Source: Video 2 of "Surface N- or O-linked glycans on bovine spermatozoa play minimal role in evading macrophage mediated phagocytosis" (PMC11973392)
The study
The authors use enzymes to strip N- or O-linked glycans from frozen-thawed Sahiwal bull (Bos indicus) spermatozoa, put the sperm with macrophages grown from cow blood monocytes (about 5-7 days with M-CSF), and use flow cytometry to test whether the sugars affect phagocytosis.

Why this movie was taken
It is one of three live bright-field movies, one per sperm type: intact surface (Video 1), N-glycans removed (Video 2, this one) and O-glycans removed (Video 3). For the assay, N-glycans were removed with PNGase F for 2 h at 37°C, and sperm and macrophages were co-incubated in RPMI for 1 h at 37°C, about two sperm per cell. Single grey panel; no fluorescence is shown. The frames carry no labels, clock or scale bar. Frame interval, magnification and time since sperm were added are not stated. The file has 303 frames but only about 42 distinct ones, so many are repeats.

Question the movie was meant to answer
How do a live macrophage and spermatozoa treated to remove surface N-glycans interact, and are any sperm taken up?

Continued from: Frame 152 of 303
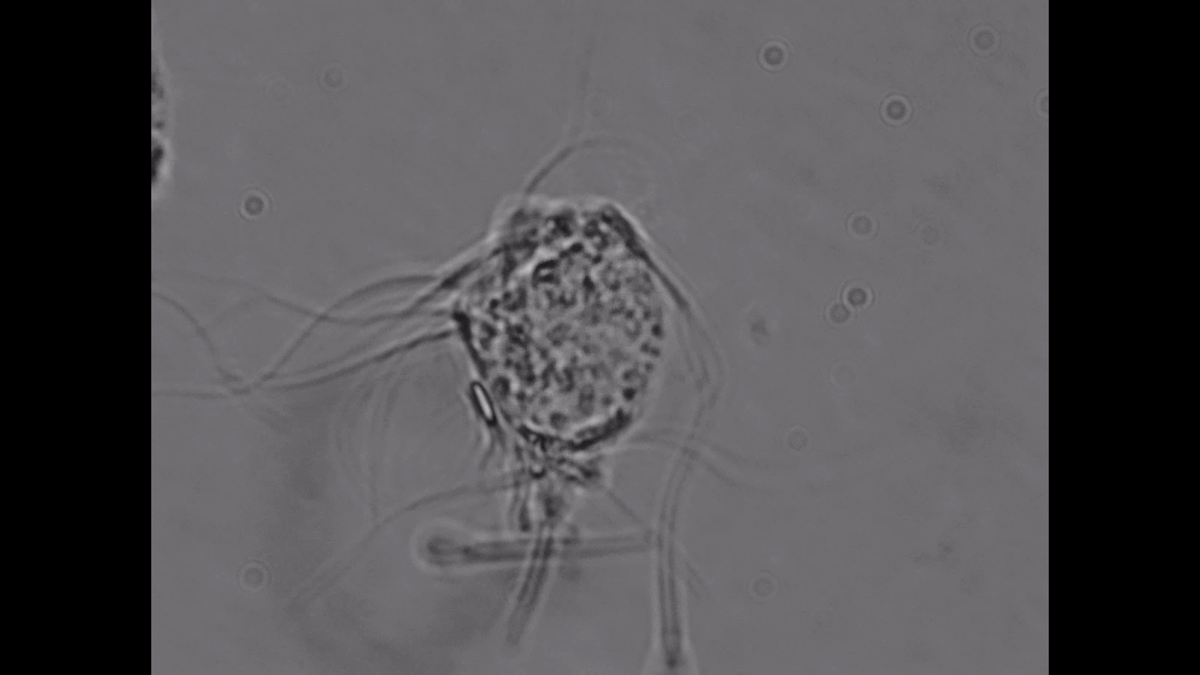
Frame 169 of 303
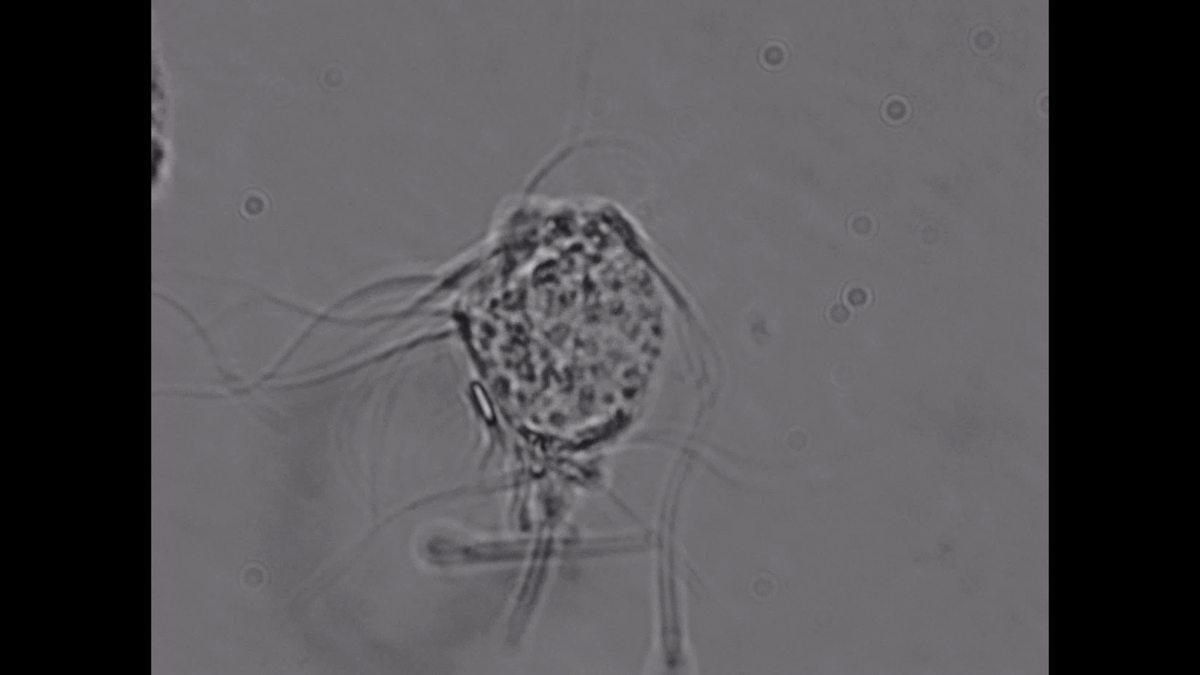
The macrophage's vesicles keep shifting within a confined space while its grip on the sperm does not change. Along the flank away from the refractile head, granules that formed a soft, blurred texture resolve into separate dark bodies, mostly late in the interval. The sperm head and tails keep the same sharpness, so the focus did not change across the whole field. Granules in this region sharpened and then smeared earlier, and this return suggests that vesicles move in and out of the focal plane in place. New vesicle formation or delivery to a captured sperm is less likely. Thermal jostling is enough to explain it, although short motor-driven runs remain possible. The ringed vesicle keeps its inner dark bar, so that state lasts longer than its earlier flickers.

The tail beside the cell's base still holds its shallow S, which extends its rest without showing whether its axoneme has failed. No head moves inward and no membrane climbs a tail, so the sperm remain bound, with uptake undemonstrated.

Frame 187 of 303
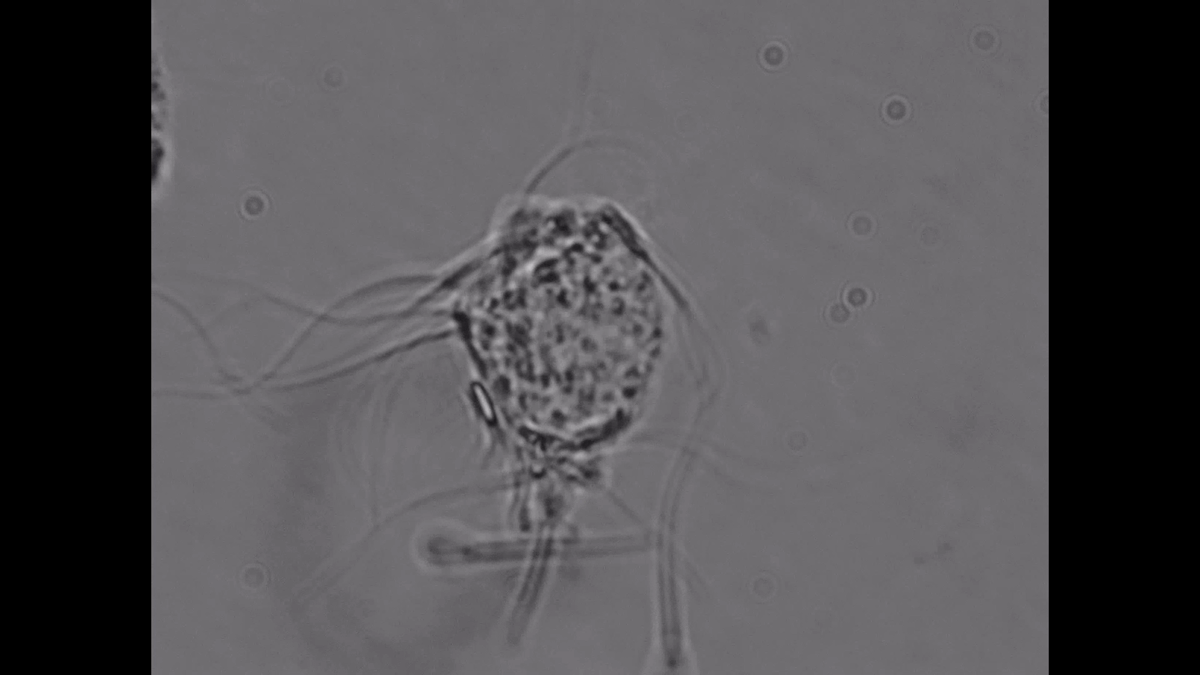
The macrophage keeps reshuffling its small vesicles without redirecting them toward its captured sperm. Fine granules in the mid-cytoplasm blur and lose contrast first, then reappear as separate dark bodies in a new arrangement, especially just below the ringed vesicle, while the larger vesicles along the far flank mostly stay in place. The inner bar of the ringed vesicle thickens into a dark patch beneath its arc, so the longer-lived state noted before was not permanent. A small granule passing over or under it, or a change in its depth, would explain this as well as a change in its contents, and nothing shows fusion with a neighbour.

The refractile head, the border profiles and their tails stay fixed, and the tail beside the cell's base keeps essentially the same shallow S. Its longer rest fits stalled motility or a passively settled flagellum. Attachment therefore outlasts the visible tail movement, but no membrane advance follows that quiet phase, and uptake remains undemonstrated.

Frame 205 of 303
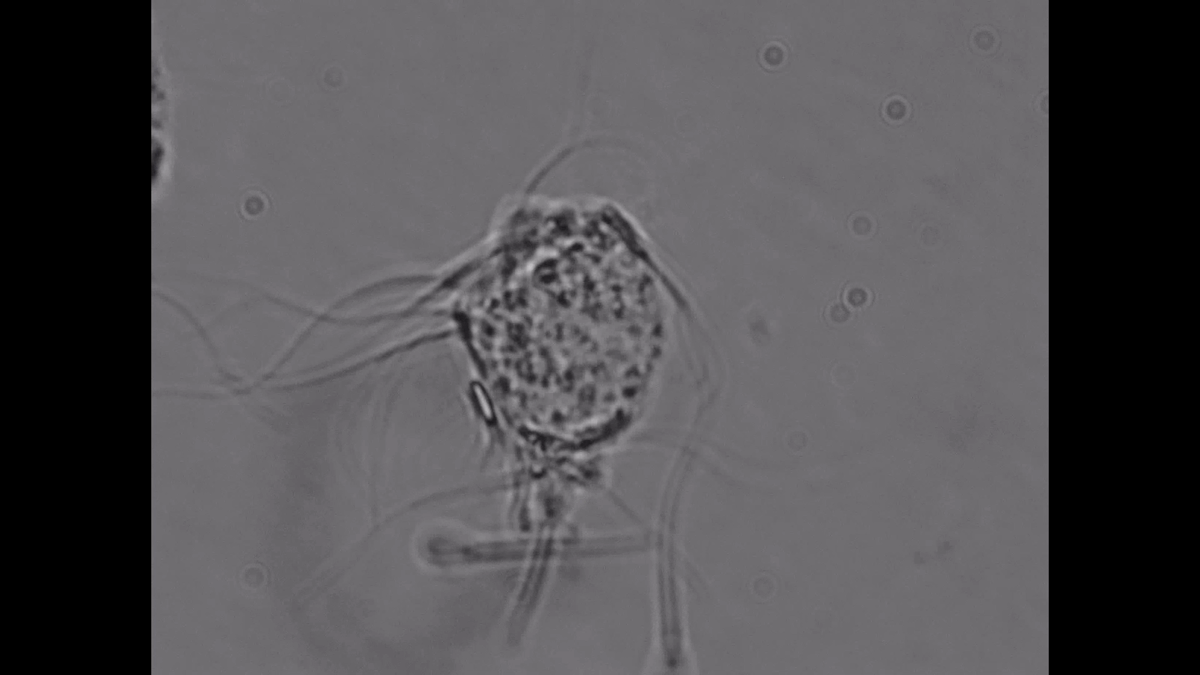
The macrophage's small vesicles go on shuffling in place, and its hold on the captured sperm is unchanged. Granules in the mid-cytoplasm take up a different arrangement in two successive steps of similar size, while the larger dark vesicles along the flank away from the refractile head stay close to where they were. The ringed vesicle near the upper side changes most clearly by the end: its arc and the dark patch below it now read as a rounder, more closed ring around a dark centre. As this vesicle had a dark centre earlier and lost it, the change is probably another shift in depth or a granule crossing it, rather than a step in phagosome maturation; its size and position give no sign that it holds a sperm head.

The tail beside the cell's base keeps its shallow S, so its rest continues. No head moves inward and no membrane advances along a tail, leaving attachment stable and uptake undemonstrated.

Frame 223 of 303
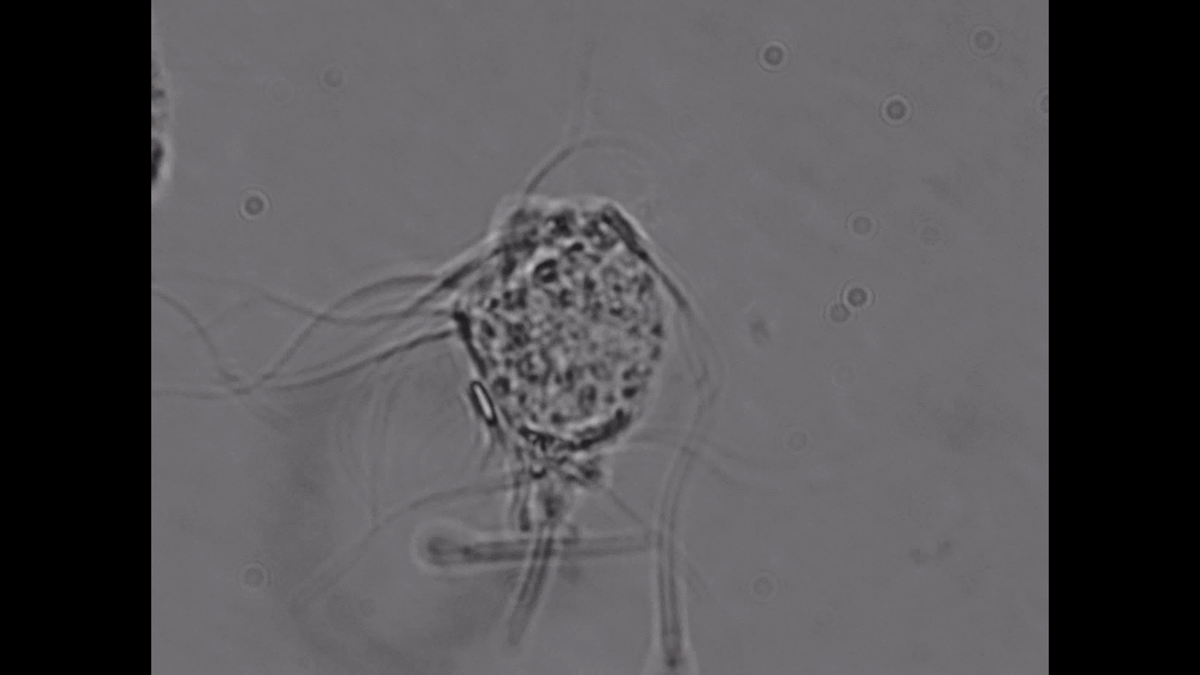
The macrophage's cytoplasm keeps jostling locally while its captured sperm stay put. The mid-cytoplasm changes by a similar amount in each new exposure and loses several distinct dark granules to a finer, paler speckle. Nearer the refractile head, other granules come to surround a paler centre in a rosette less than half as wide as a border profile is long. The larger vesicles along the opposite flank and near the base stay in place, and the sperm head remains sharp, so the focus has not shifted across the whole field. The small vesicles have probably moved slightly in depth or dispersed, as crowded organelles do under thermal and perhaps motor-driven forces; nothing indicates that they were consumed or delivered to a sperm.

The ringed vesicle's rounder outline partly reverts to an arc over a dark patch, which supports fluctuation over maturation. The quiet tail beside the cell's base keeps its general curve, its outer part too faint to judge for small movements. No head moves inward and no membrane advances, so binding persists without demonstrated uptake.

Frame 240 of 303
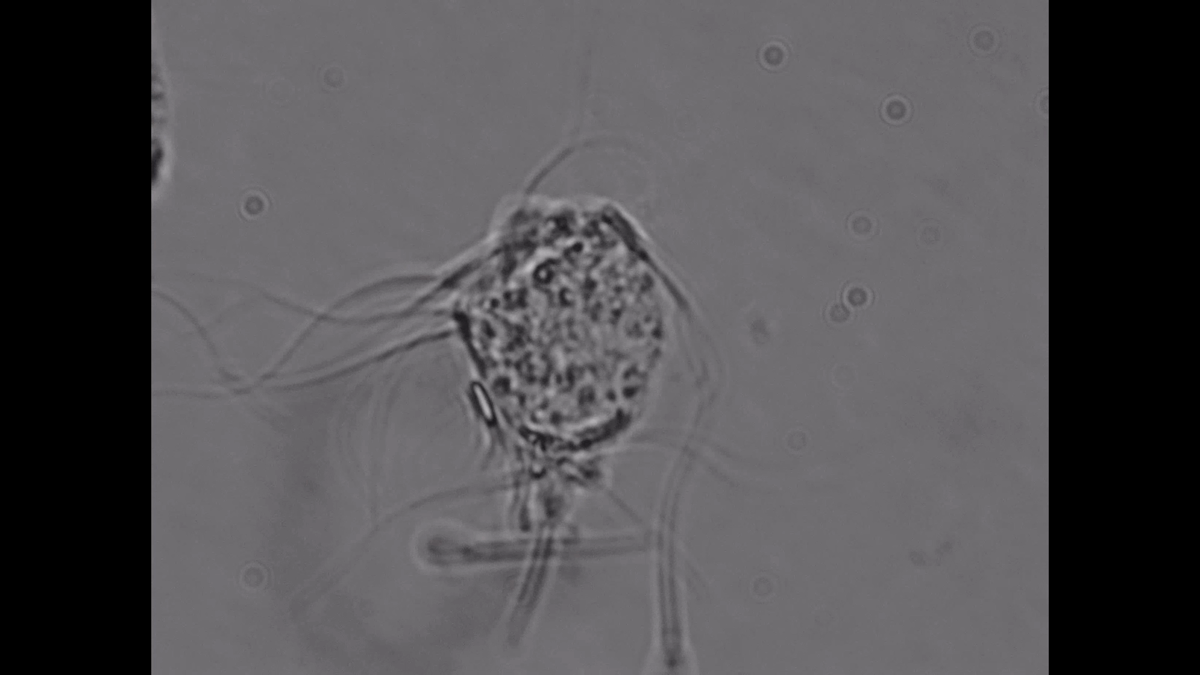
The macrophage's vesicles keep fluctuating in place, and its hold on the captured sperm does not loosen or progress. The ringed vesicle rounds up midway from an arc over a dark patch to a compact, closed ring with a bright centre, and keeps that form to the end. In bright-field, a small refractile body can switch between dark and bright centres as it moves through focus, so a slight change in its depth explains this better than a change in contents. Its repeated return to a ring, in nearly the same place, suggests a vesicle confined by the surrounding cytoplasm or cytoskeleton.

The rosette nearer the refractile head persists, so that granule grouping lasts over several exposures, but it does not grow or move toward a sperm. Just below the ringed vesicle another dark granule curls around a pale centre. Vesicles low on the opposite flank shift slightly, with no common direction toward a sperm. The refractile head and border profiles stay fixed, and the tail beside the cell's base keeps its quiet curve. No membrane advances, so binding persists with uptake undemonstrated.

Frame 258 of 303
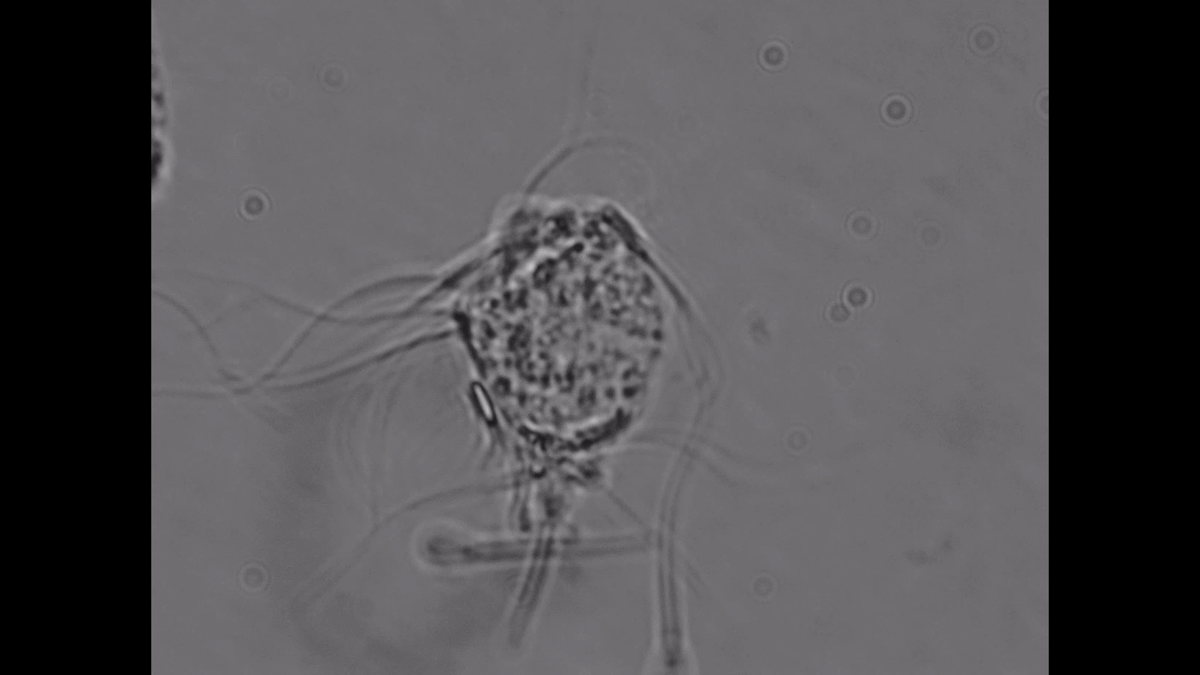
The macrophage's small vesicles continue to hold and lose groupings, while its grip on the sperm stays unchanged. In the cytoplasm on the side nearer the refractile head, the rosette of granules around a paler centre is still clear for most of the interval, then tightens and partly opens by the end. Because it has lasted through several exposures, chance alignment alone is less convincing; it may be a small vacuole with granules around it or a cluster of confined vesicles. A newly closed phagosome holding a sperm head is unlikely, because the rosette is less than half as wide as a border profile is long and no head was seen entering it. The ringed vesicle loses its bright-centred, closed outline in steps and again blends into a dark arc beside it, another reversal that fits a confined body changing depth rather than maturing.

The refractile head and border profiles stay outside that region and do not move. The tail beside the cell's base keeps its quiet curve, and no membrane advances, so binding persists with uptake undemonstrated.

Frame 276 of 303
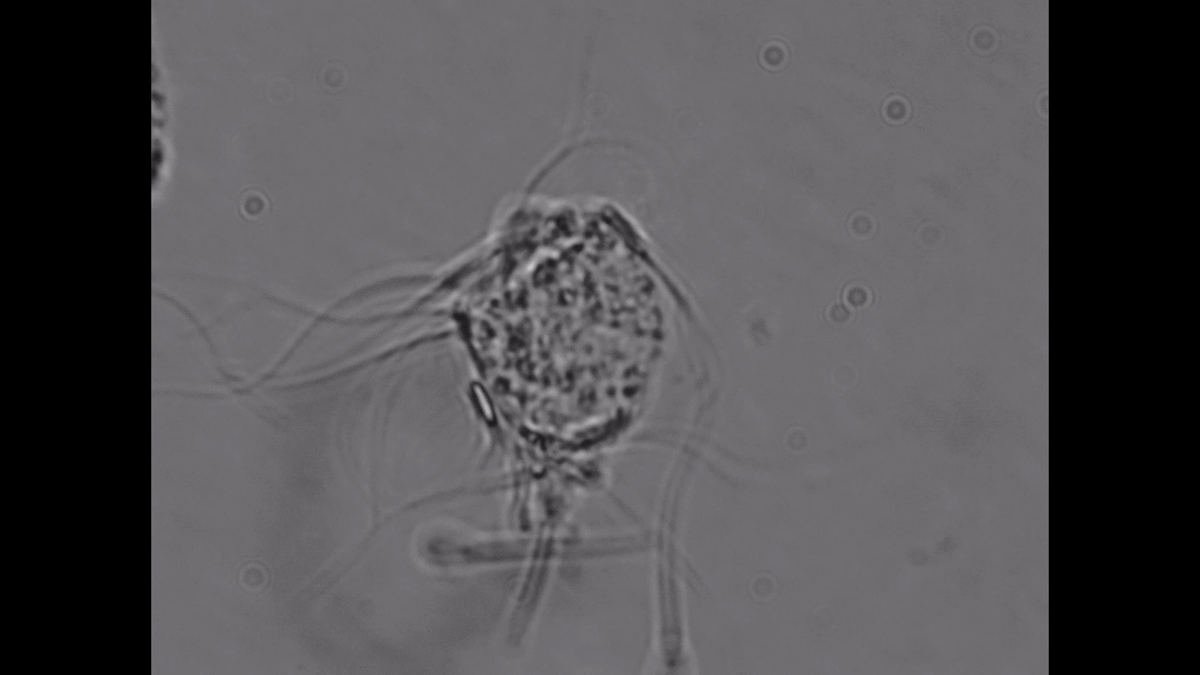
The macrophage's small vesicles keep rearranging, while its captured sperm neither move inward nor come free. In the cytoplasm just below the ringed vesicle, the curled dark granule that had lost its pale centre regains it and reads as a small ring to the end. Like the ringed vesicle, it comes and goes in nearly the same place, so it is probably one confined vesicle passing in and out of focus; it is too small, and too far from the heads seen at the border, to suggest a newly closed sperm phagosome. The rosette on the side nearer the refractile head loosens, and just above it granules draw into a more compact dark clump. The larger vesicles low on the opposite flank stay in place, so crowded local jostling still explains the pattern without directed transport.

The refractile head, border profiles and quiet tail beside the base keep their positions, and no membrane advances. Binding persists with uptake undemonstrated.

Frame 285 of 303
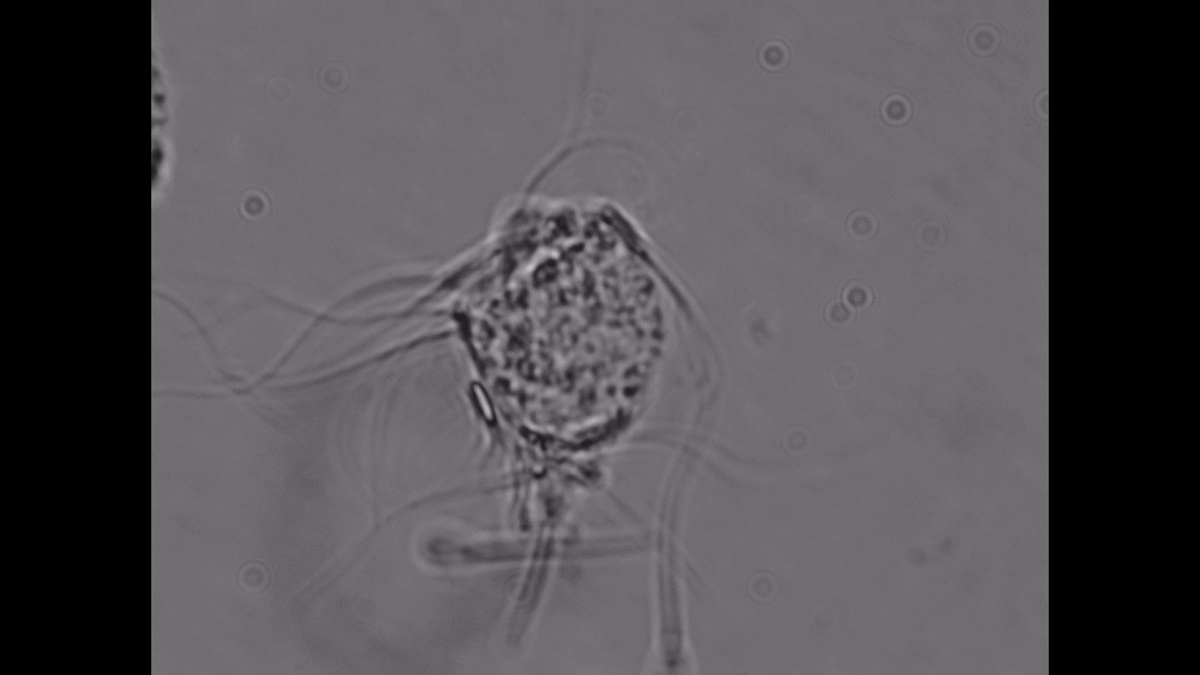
The macrophage's fine vesicles change their groupings again, while its attachment to the sperm stays the same. The small pale-centred ring below the ringed vesicle loses its clear outline and becomes a short dark bar beside a pale spot, and the mid-cytoplasm shows a finer, less separated texture. A body that changes between ring and bar in place is more easily explained by a vesicle shifting in depth or turning than by a new phagosome, which should keep a continuous boundary. The dark clump nearer the refractile head remains. The ringed vesicle and the larger vesicles low on the opposite flank stay close to their earlier positions, so small bodies again move more than large ones.

The tail beside the cell's base keeps its general S, with only faint differences in its contrast that do not establish renewed beating. The refractile head and border profiles do not move inward and no membrane advances, so binding persists with uptake undemonstrated.

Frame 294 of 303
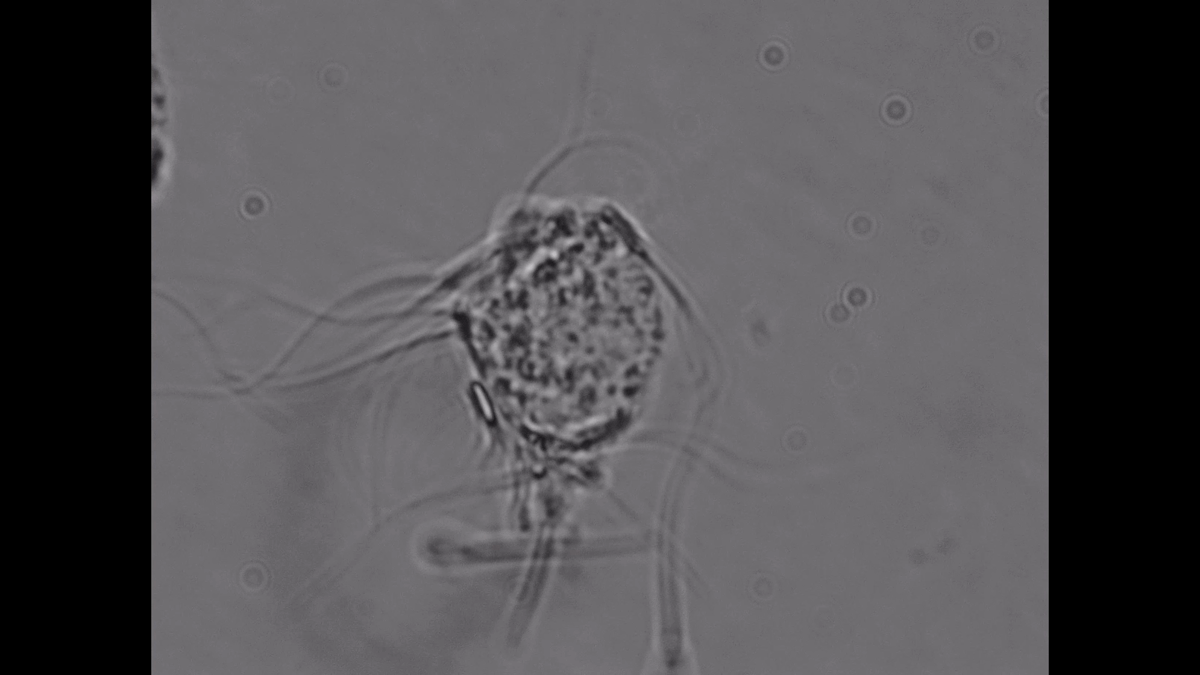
The macrophage's fine vesicles regroup once more, and its hold on the sperm neither advances nor fails. The blurred texture of its mid-cytoplasm gives way to a few small dark granules on a paler ground, mainly toward the flank away from the refractile head. The sperm head and the larger vesicles low on that flank stay sharp and in place, so small vesicles probably jostled or changed depth locally. The clearing has no continuous boundary and contains no recognisable sperm head, so it is unlikely to be a phagosome.

The tail beside the cell's base keeps its shallow S, with only faint differences in its outer part, so renewed beating is not established. The border heads stay put and no membrane climbs a tail. Near its end, the movie shows that a macrophage can keep several PNGase F-treated sperm bound, but it neither demonstrates uptake nor isolates the effect of N-glycan loss.

